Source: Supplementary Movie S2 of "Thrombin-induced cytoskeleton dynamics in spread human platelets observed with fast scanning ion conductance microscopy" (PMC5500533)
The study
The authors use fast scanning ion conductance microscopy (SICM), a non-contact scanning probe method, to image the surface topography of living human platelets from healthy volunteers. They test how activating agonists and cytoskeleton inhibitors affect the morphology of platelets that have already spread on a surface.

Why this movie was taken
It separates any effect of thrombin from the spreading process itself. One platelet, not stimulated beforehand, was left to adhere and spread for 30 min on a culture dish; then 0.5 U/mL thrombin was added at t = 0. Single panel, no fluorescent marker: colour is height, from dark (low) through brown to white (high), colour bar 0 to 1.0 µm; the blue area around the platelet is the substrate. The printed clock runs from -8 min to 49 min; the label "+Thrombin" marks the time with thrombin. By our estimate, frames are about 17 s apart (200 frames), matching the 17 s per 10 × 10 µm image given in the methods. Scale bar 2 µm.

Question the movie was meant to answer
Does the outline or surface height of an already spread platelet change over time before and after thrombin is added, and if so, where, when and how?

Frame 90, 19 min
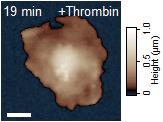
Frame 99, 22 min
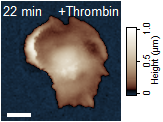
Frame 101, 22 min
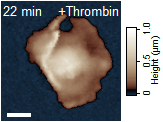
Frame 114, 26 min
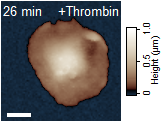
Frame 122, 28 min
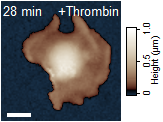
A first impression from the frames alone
A crest as tall as the centre detaches from the edge and moves inward with a steep inner face, leaving thicker sheet outside it. Seen: a crest near 0.9 µm rings the left lobe at 22 min, then lies about 1.5 µm inside the edge within about half a minute while the outer margin hardly moves. The inner side drops abruptly to thin sheet and the outer side slopes gently, so a thick domain appears to invade a thin one. Similar events occur at 35-36 and 40-41 min. Inference: the lamellipodium folds back over itself, or a thickness and actin front propagates centripetally. Both would recycle margin into the centre, and a platelet has little material to spare.

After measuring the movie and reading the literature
Platelet edge may fold back over itself
In one thrombin-treated spread platelet the thin rim rose into a wall about 0.9 micrometres high that swept inward within about a minute and left a band about twice as thick that thinned back over five minutes; inward-moving crests were seen in two other thrombin-treated platelets, and the rim folding back on itself is the likely but untested explanation.

What is not settled comes first. The microscope maps only the upper surface, so the number of membrane layers is untested, and the lasting doubling in thickness was measured in 1 of 3 events in 1 platelet. 

A spread platelet is a thin skirt around a low mound. About 21 minutes after thrombin the left margin of this one pulls in (area 37.4 to 34.7 um2). A bright rim then runs along the lower-left edge, rises to a 0.9 um wall around the left lobe and in two frames crosses 1.0-1.9 um of cell, at a median 69 then 25 nm/s.

Three measurements describe the motion. The steep side changes from outer (5 of 5 rows at f98) to inner (5 of 5 at f99 and f100). The sheet ahead stays within about 0.03 um of its earlier height. Behind the front, a 0.18 um sheet reads about twice as thick, stays near 1.9 for about a minute and recovers in about five minutes. Sheet remains outside the crest, and the edge retreats only 0.2-0.5 um. The simplest reading is that the rim lifts, topples inward and lies on the cell before being resorbed; I put this at about 65%.

Several results pull the other way. Events at 35-36 and 40 min travel inward but lose their extra thickness within a frame or two, and in the third the edge retreats as well. Apparent left-side volume rises by about 1.1 um3 and falls back, so trapped medium or probe broadening contributes, or material flows within one layer. The centre rises from 0.61 to 0.71 um after arrival but falls back, and most of its growth came earlier, so recycling of rim into centre is not shown.

Artefact is unlikely: the probe scans faster than the crest moves, and inward crests appear in 3 of 11 thrombin-treated platelets, the three viewed frame by frame. My steepness score is zero in the one unstimulated platelet and near zero before thrombin, though it also fires on static furrows.

The paper reports waves along the edge and traces them only in the periphery; its Fig 2e shows a frame like f97 without comment. Fig 3, Fig 4 and the supplementary figure images were not opened. Backward-folding, centripetal ruffles are known in other cells. What may be new is only their height-resolved appearance in thrombin-treated platelets; my searches covered open papers and missed older literature.

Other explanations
(1) Inward actin or thickness front within one continuous layer. For: about 20-70 nm/s, near the 75-200 nm/s quoted for actin waves; apparent volume is not conserved; lasting doubling seen once only. Against: starts at the edge, wall slope up to 3.3, flat plateau rather than pulse. About 22%; not excluded. 
(2) Retraction with pile-up. For: area falls 37.4 to 34.7 um2 over f93-95; the edge also retreats in the third event and in S1b. Against, first event: edge moves in only 0.2-0.5 um while the crest goes 1.0-1.9 um and sheet stays outside it. About 10%; may trigger lifting, and may weigh more in the later events. 
(3) Scan artefact (raster timing, pipette broadening, display clipping). Can bias height, width and apparent volume; the top at f99 reaches the top of the colour bar locally (1.02). Against: successive frames, three platelets, absent in S1a. About 2%. 
(4) Swelling or bleb moving inward. Against: sharp linear crest, unchanged sheet ahead. About 1%.

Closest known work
NEAREST, opened: PMC11507850 (passages), review of membrane ruffles: linear ruffles form near the periphery within 1 min, make the leading edge 'fold or crease backward and sometimes wave toward the cell center'; keratinocyte ruffles move centripetally and fade (Borm et al., cited there, not opened). Same: origin, direction, timescale, fading. Differs: other cells; no height-resolved thickness in the passages read. LEFT AS NEW: only the height-resolved sequence in thrombin-treated platelets, with doubling in one event. 
PMC5500533 (source, opened): same movie, edge-parallel waves. 
PMC11961229 (passages): SICM volume of single platelets including thrombin; passages returned do not describe ruffles or inward crests. 
PMC5481797, PMC4289068 (abstracts only): circular dorsal ruffles as actin fronts in other cells. 
PMC12355061 (abstract only): SICM of confined platelets.

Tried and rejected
Whole-cell apparent volume as a test of folding: 9.28 um3 (f95) to 10.5-10.6 (f98, f100); pipette broadening could give a similar rise, so it proves no void, and it does not fit a pure fold. A check used a provisional colour-bar zero and serves only for area and relative volume. Fast-axis test: second differences alike in x and y; axis not identified. Inward-steep score: non-specific where static furrows or thick bodies occur (S4a, S4b), so not used to count repeats or to judge inhibitors. Doubling in the two later events: regions too small and the ratio decays fast; counted against. Literature: seven searches... of which none returned a platelet report of this; open-access only, and older platelet microscopy was not reachable, so absence is weakly supported.

